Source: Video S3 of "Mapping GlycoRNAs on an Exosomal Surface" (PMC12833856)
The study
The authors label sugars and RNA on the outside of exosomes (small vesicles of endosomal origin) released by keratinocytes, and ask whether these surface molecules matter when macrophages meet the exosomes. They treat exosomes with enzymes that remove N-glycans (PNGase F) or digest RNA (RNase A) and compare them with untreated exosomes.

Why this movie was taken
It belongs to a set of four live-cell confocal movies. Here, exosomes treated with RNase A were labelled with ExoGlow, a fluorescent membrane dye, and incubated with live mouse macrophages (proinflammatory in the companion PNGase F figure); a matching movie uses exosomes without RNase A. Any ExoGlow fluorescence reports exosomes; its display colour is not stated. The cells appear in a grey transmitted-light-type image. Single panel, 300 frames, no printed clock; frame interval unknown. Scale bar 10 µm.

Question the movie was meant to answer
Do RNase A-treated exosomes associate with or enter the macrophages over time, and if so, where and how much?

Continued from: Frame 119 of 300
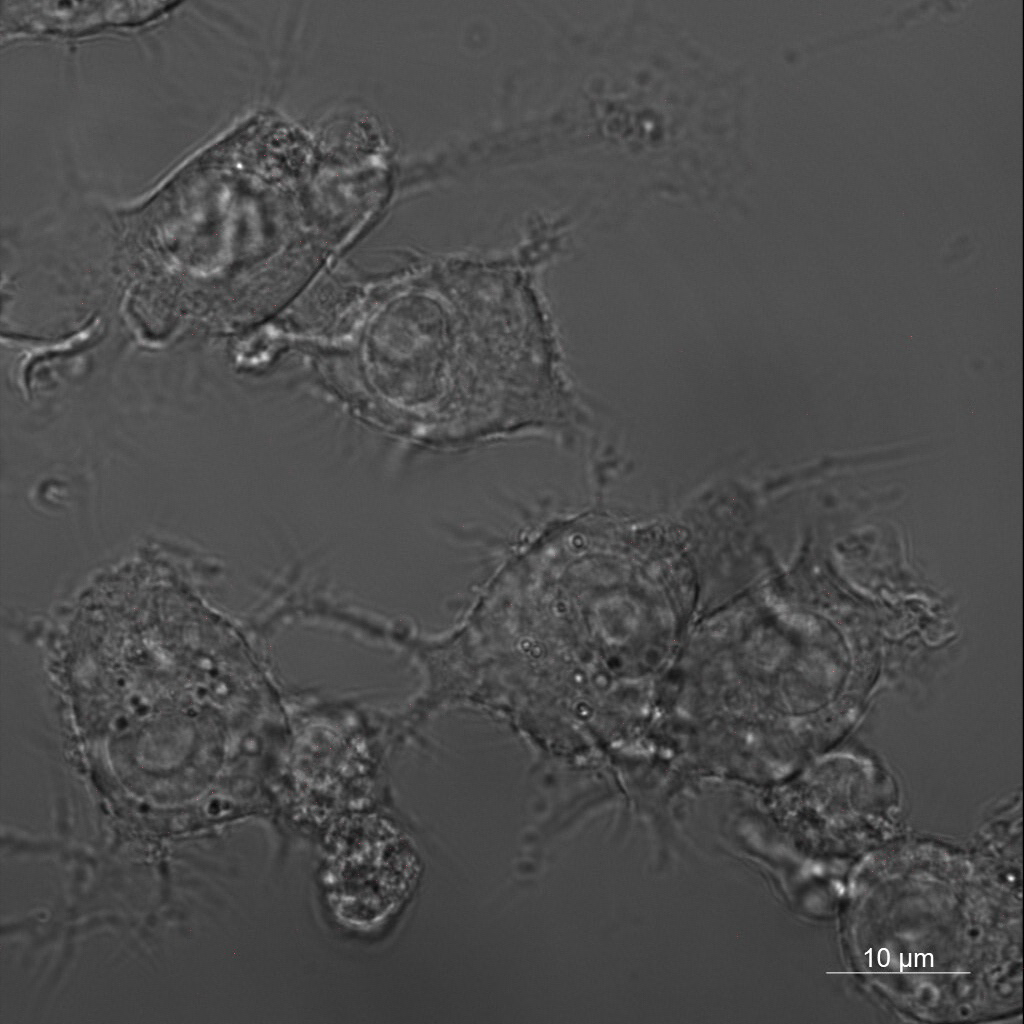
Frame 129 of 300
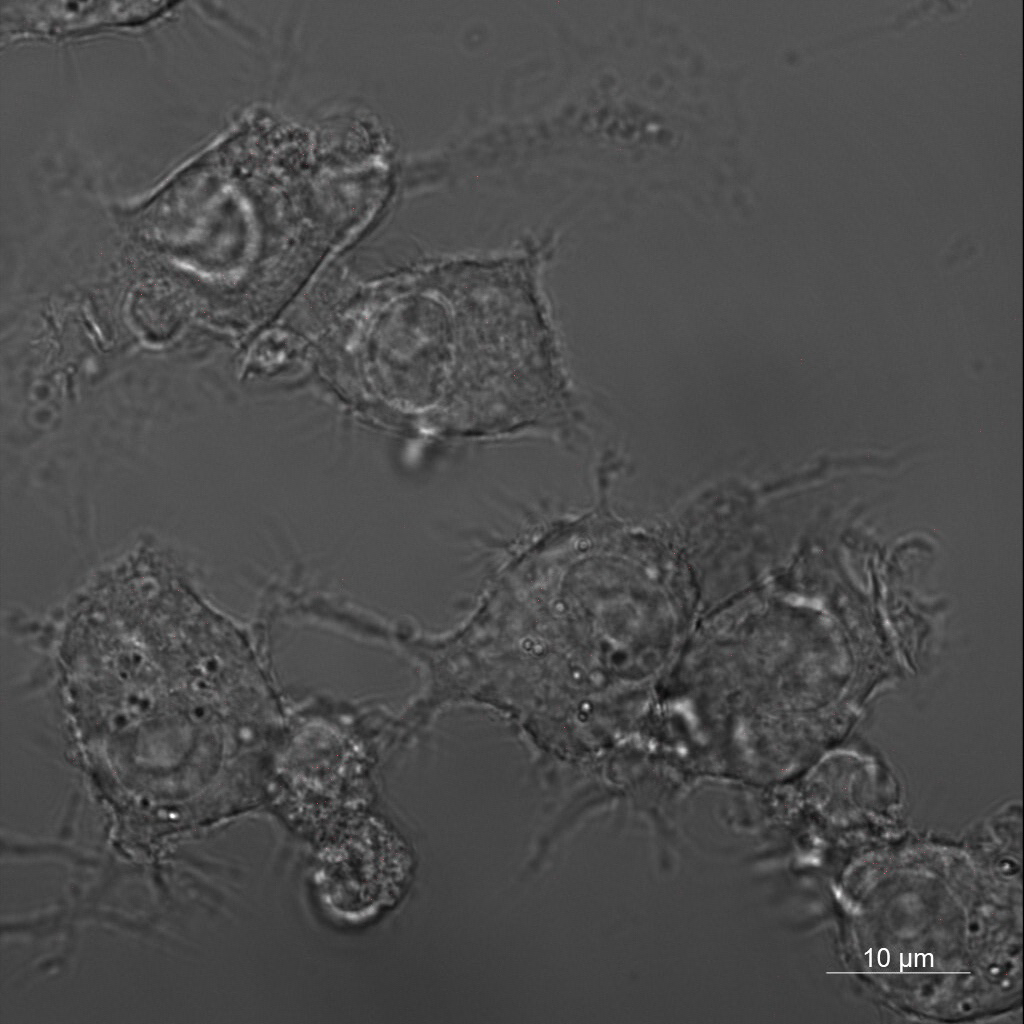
The macrophages lift spread membrane back into folds, showing again how briefly each ruffle lasts. In the right-hand central cell, the lacy sheet facing open space gathers step by step into long, parallel ridges, while the fold over its nucleus shortens into a bright arc at the nuclear margin. Local actin assembly probably raises one region as another relaxes. The scale-bar macrophage's lobed sheet is quickly lost, leaving blurred bright tufts, so it had not settled stably. The upper pair's lower cell grows a new out-of-focus projection from its lower margin, probably a raised ruffle or a bleb, and its stalked knob broadens into a lobe wedged against its neighbour.

The uppermost cell's distant fold breaks into short ridges and small round profiles, with no cup closure visible. Its basal lobe rounds up again, supporting reversible curling.

ExoGlow remains in isolated specks, including off the cells, with no enrichment on folds or round profiles. Capture of RNase A-treated exosomes is still not shown.

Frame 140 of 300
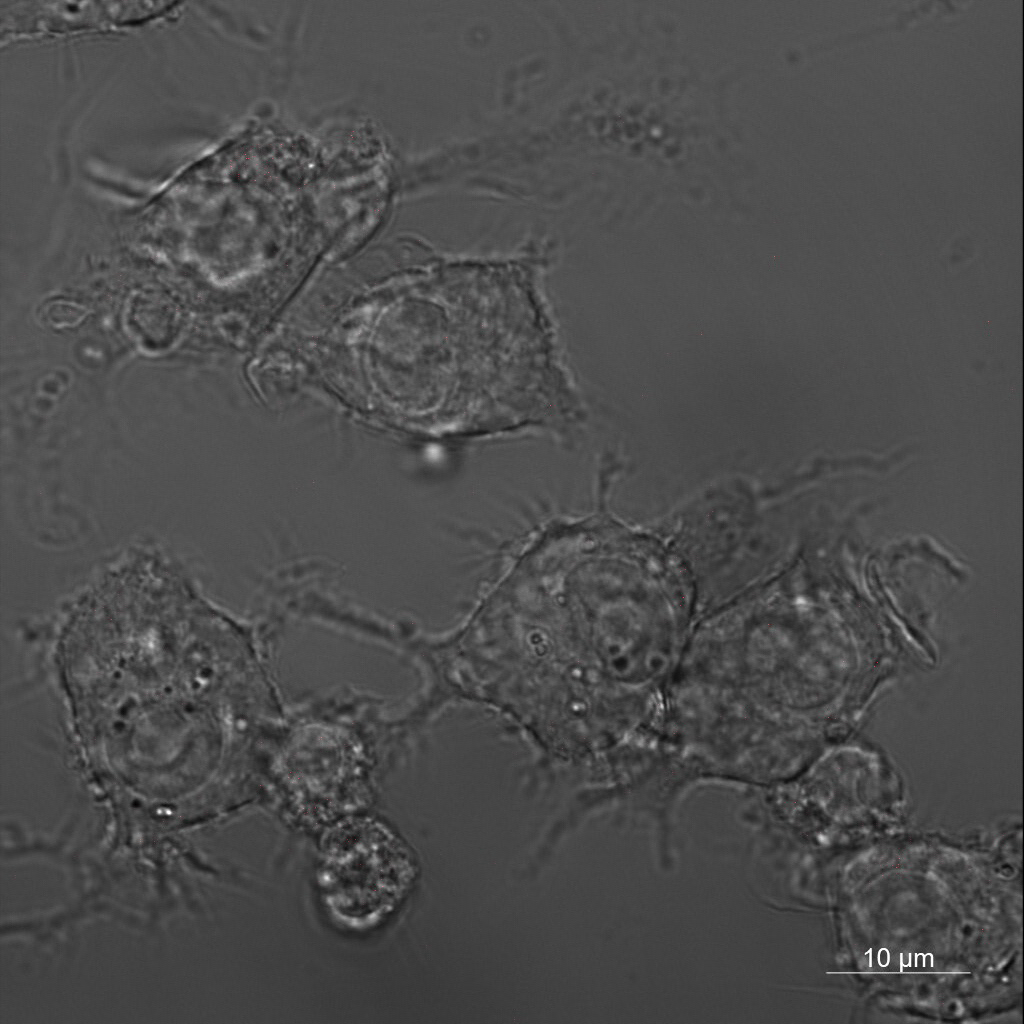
The macrophages clear their dorsal folds while raising new ones at their margins, so the surface keeps turning over without net spreading. In the right-hand central cell, the fold over the nucleus fades early, exposing the nuclear outline. The bright folds at its junction with the left-hand cell then collapse, and its parallel ridges resolve into one long ridge beside a curled sheet. The scale-bar macrophage's tufts also flatten.

The uppermost cell's ridges on the left curl into a nearly closed loop by mid-interval, which flattens by the end. That favours curled membrane over a stable macropinosome. A blurred, blade-like protrusion then rises quickly at its upper-left corner, probably an actin-driven ruffle above focus. The lower cell of the upper pair rounds its out-of-focus projection into a bright knob, which slightly favours a bleb.

ExoGlow becomes about half as dense again among the uppermost cell's granules, and the specks now recur at one compact site, about a micrometre across, near the nucleus. This is the first local gain in the movie. Labelled exosomes gathered in an endosome would fit, but so would an autofluorescent lysosome moving into focus, so capture of RNase A-treated exosomes is not demonstrated.

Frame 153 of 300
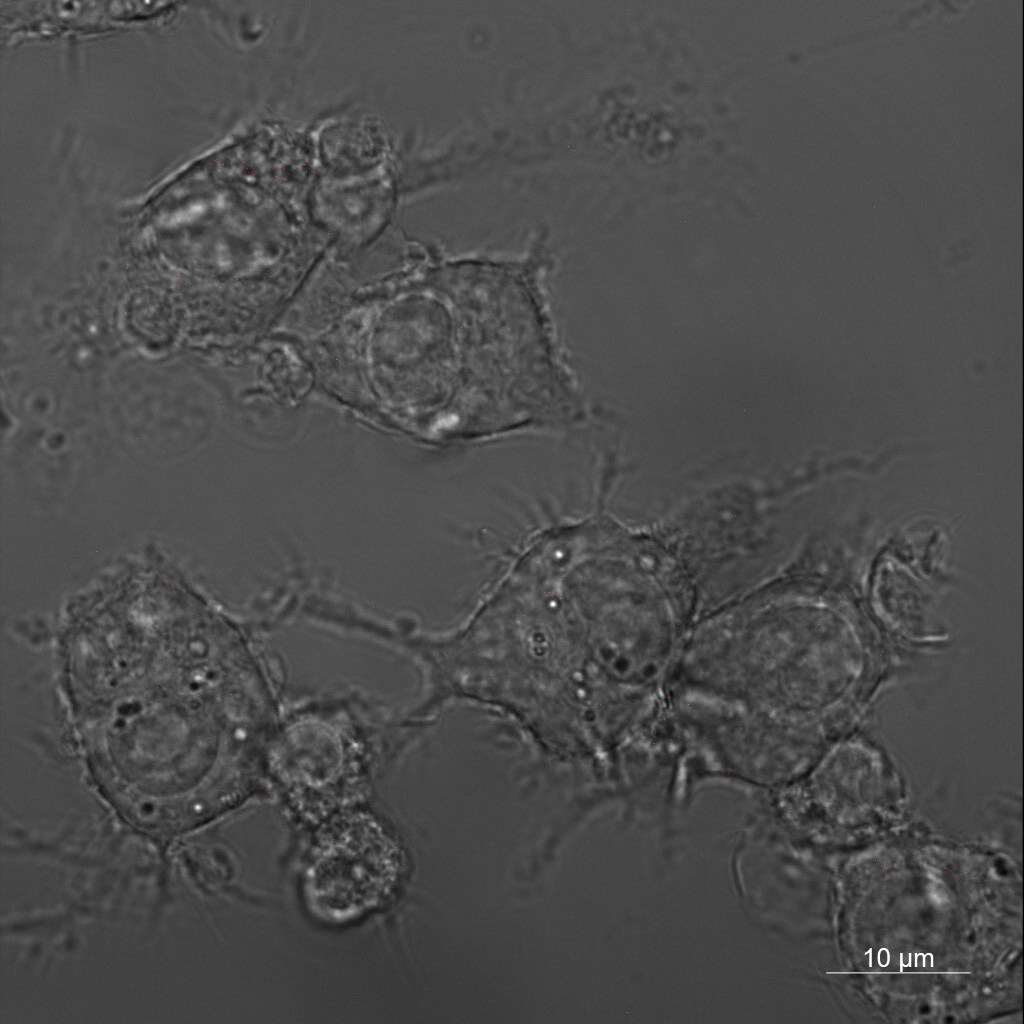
The macrophages pull their raised membrane back over their own bodies. The lower cell of the upper pair draws its bright knob inward across its lower margin, ending as a patch above the cell. The uppermost cell's blade-like ruffle shortens as bright folds spread over its nucleus, leaving a smoother edge. Cortical actin contraction probably drives this, favouring a ruffle folding back as much as the bleb I suggested earlier. Where the long process leaves the uppermost cell, its elongated flank rounds into a distinct two-part lobe, and thin strands stretch between that lobe and the lower cell as the gap opens. The right-hand central cell curls its long ridge into an open cup and rebuilds bright folds at the junction, while the scale-bar macrophage spreads a thin rounded sheet. No cup is seen sealing.

Refractile vesicles appear beside the left central nucleus, through transport or a focus shift.

ExoGlow holds its compact focus among the uppermost cell's dark granules in nearly every frame, which favours a real cell-associated source over noise. RNase A-treated exosomes in an endosome or an autofluorescent lysosome would both fit. The scale-bar macrophage and the small refractile cell carry weaker signal, and no cell shows a rim, so any capture is slight and uneven.

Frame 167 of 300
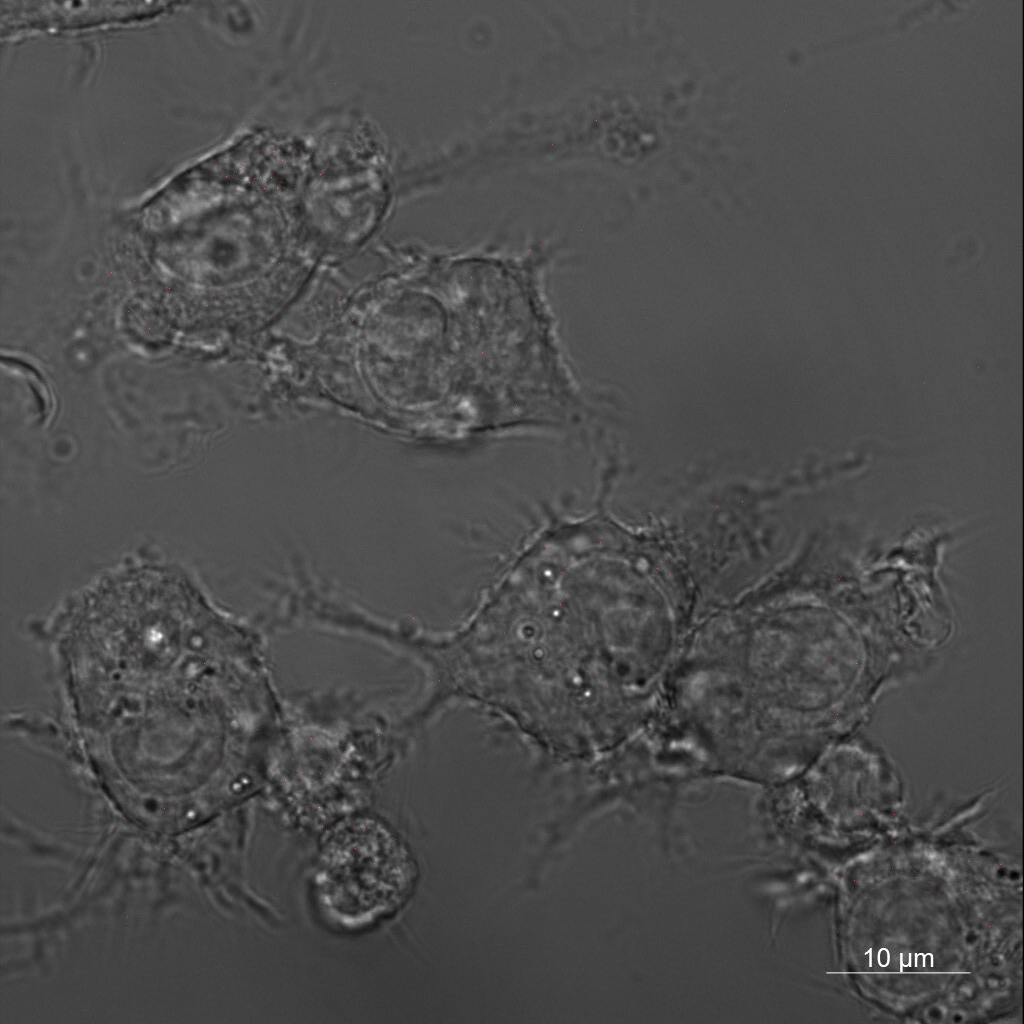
The macrophages spread and withdraw thin lamellae within this short interval, with their bodies still anchored. Below the uppermost cell's basal lobe, a faint sheet gains a crisp, rounded edge by mid-interval, then breaks up and fades; branched-actin extension followed by loss of support or adhesion probably explains this. The uppermost cell's dorsal folds relax enough to expose a nucleolus, then a bright fold returns at the nuclear margin. The small loop at the junction of the upper pair crumples into a knot.

The right-hand central cell narrows its open cup into a loop, then twists it into spiky folds, again without a visible macropinosome. The scale-bar macrophage loses its thin sheet and projects bright, blurred tufts instead. The small refractile cell becomes rounder while still touching its neighbour, which leaves detachment possible.

ExoGlow specks persist among the uppermost cell's dark granules without clearly intensifying, and a few lie off cells. This fits slight cell-associated signal or autofluorescence, not demonstrated uptake of RNase A-treated exosomes.

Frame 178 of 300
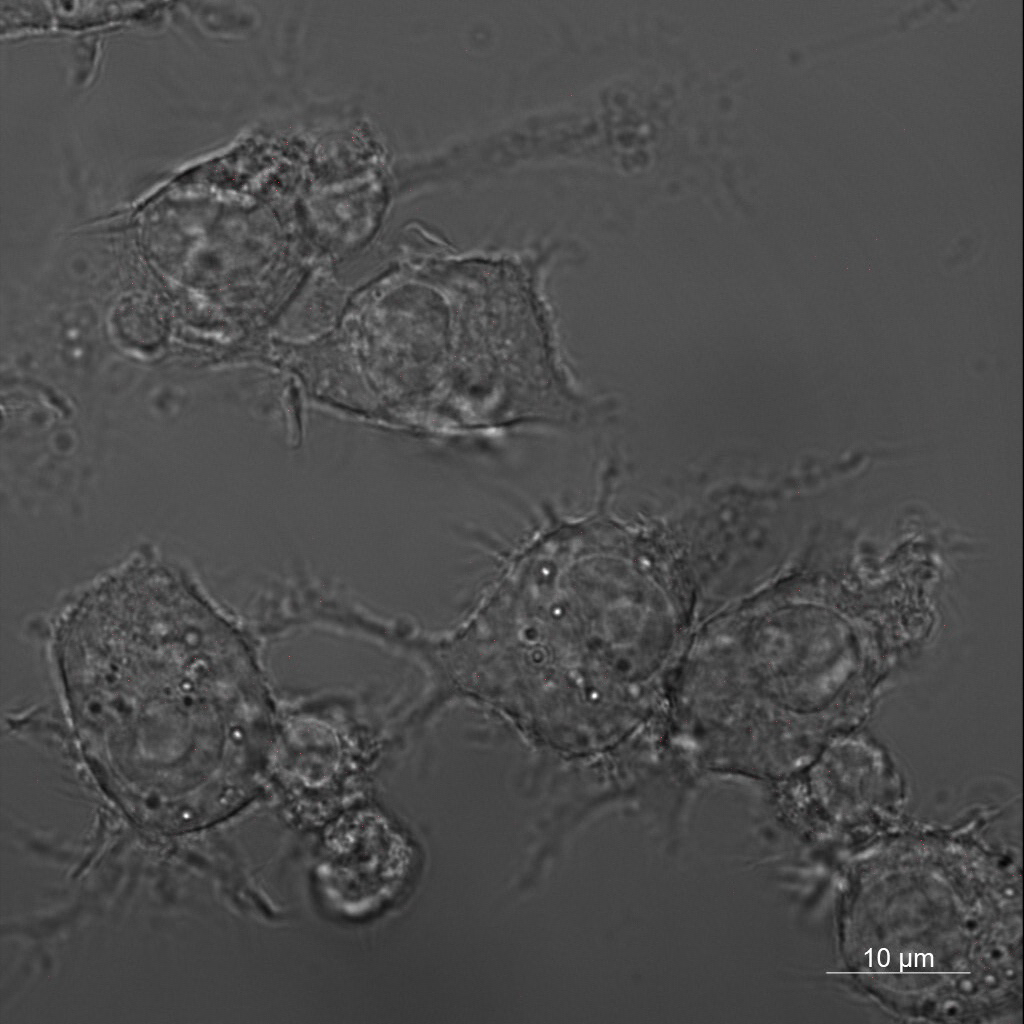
The macrophages turn crumpled membrane back into thin, directed protrusions while their bodies stay anchored. In the upper pair's lower cell, the knot at its junction with the uppermost cell pushes out a narrow blade over the second half of the interval, steadily lengthening into open space, while a thin curved fold rises from its opposite margin. The uppermost cell sends out a sharp spike at its upper-left corner, which then swings downward. Local actin assembly probably drives all three; each could be a sheet seen edge-on rather than a true filopodium.

Retraction runs alongside. The faint sheet below the uppermost cell's basal lobe folds up quickly, then lingers as a small rounded patch, more likely collapsed membrane than a macropinosome. The right-hand central cell's spiky folds become a lacy cluster, and its bright junctional folds flatten.

ExoGlow specks remain among the uppermost cell's dark granules without clear gain, and the new protrusions carry no enrichment. Capture of RNase A-treated exosomes is still not demonstrated.

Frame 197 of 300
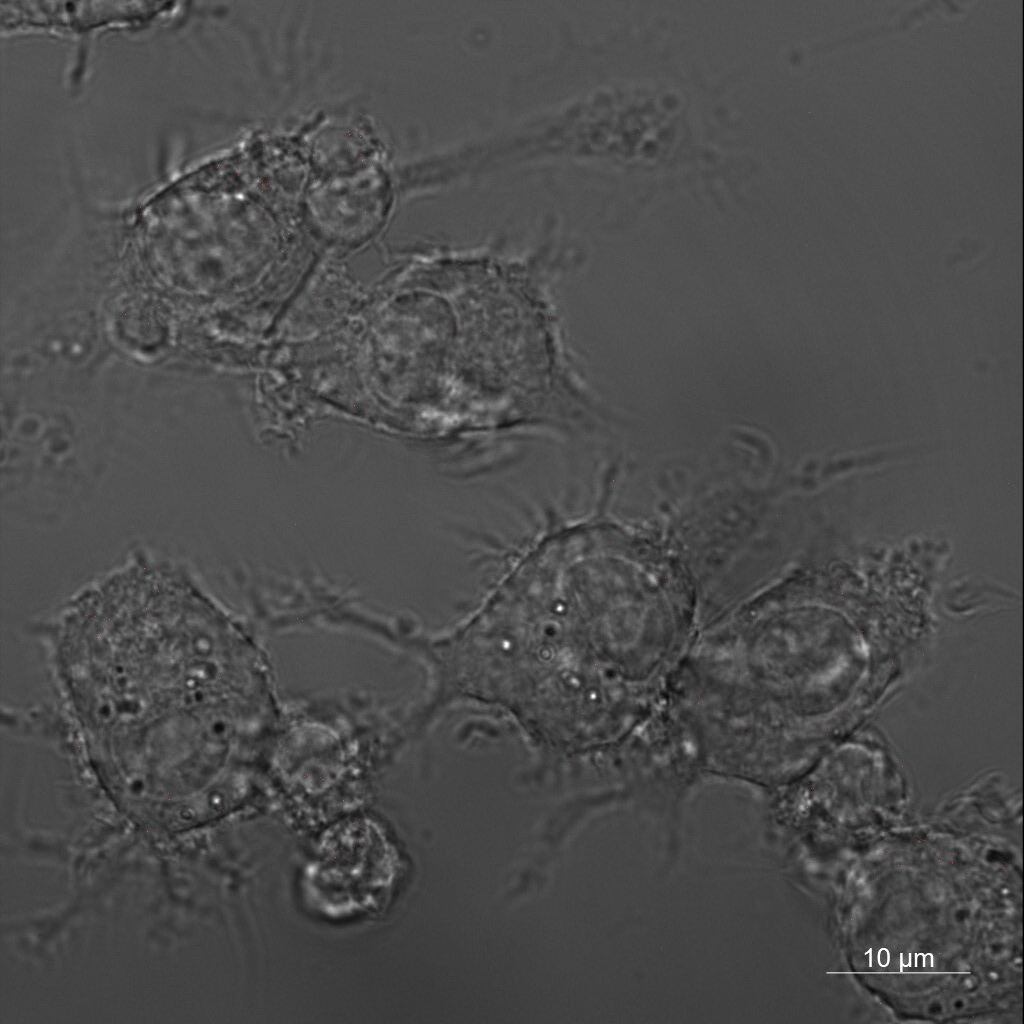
The macrophages unfold some protrusions into sheets before crumpling them. The narrow blade from the upper pair's lower cell broadens early into a small, angular flap, then collapses into a lacy tuft. This supports my earlier suggestion that it was a sheet seen edge-on rather than a filopodium. The same cell extends a curved projection from its lower margin by mid-interval, which dissolves into blurred folds by the end.

The right-hand central cell raises a bright ridge between its junction and nucleus. The ridge holds for several frames, then fades quickly, probably as a dorsal actin-supported fold relaxes. Its lacy cluster flattens as a thin looped protrusion appears beyond it. The scale-bar macrophage straightens its tufts into a bright upright fold, which crumples late. No cup is seen sealing.

ExoGlow is unchanged among the uppermost cell's dark granules, and its compact focus at the nuclear margin stays in place as the membrane around it keeps moving. Such a fixed perinuclear site fits an endosome or lysosome better than exosomes on ruffling membrane, although one plane cannot separate inside from above. The scale-bar macrophage remains weak. With no gain, progressive capture of RNase A-treated exosomes remains unproven.

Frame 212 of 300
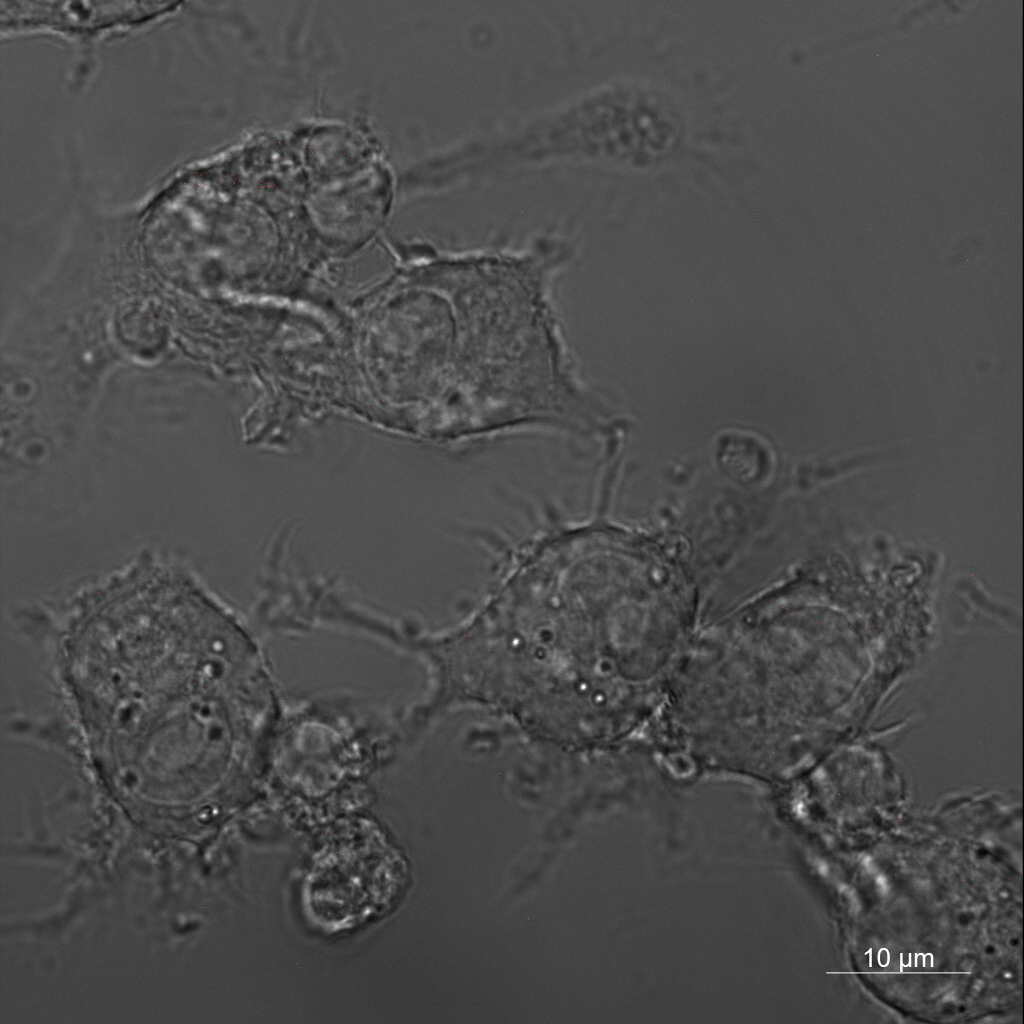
The macrophages are now making contact with each other as well as ruffling. The spike on top of the left central macrophage lengthens from about mid-interval as the lower cell of the upper pair draws its trailing corner into a point, and by the end the two meet in a thin, apparently continuous link. Actin-driven extension and adhesion probably made it; continuity of the two membranes or cytoplasm is not shown.

Along the upper pair's junction, a short ridge grows into a long, sharp fold, while bright folds over the uppermost nucleus rise and then break up. The hooked protrusion behind the central pair curls into a loop and ends as a rounded profile, and a small ring appears at that pair's junction and lasts several frames. Both are better macropinosome candidates than most earlier folds, but curled membrane would look alike.

ExoGlow's compact focus at the uppermost cell's nuclear margin reaches its brightest level so far, with a second, looser patch among the neighbouring granules. The rise is modest, from a very weak signal, and could reflect better focus as much as added dye. Neither ring-like profile is enriched, so uptake of RNase A-treated exosomes is still not demonstrated.

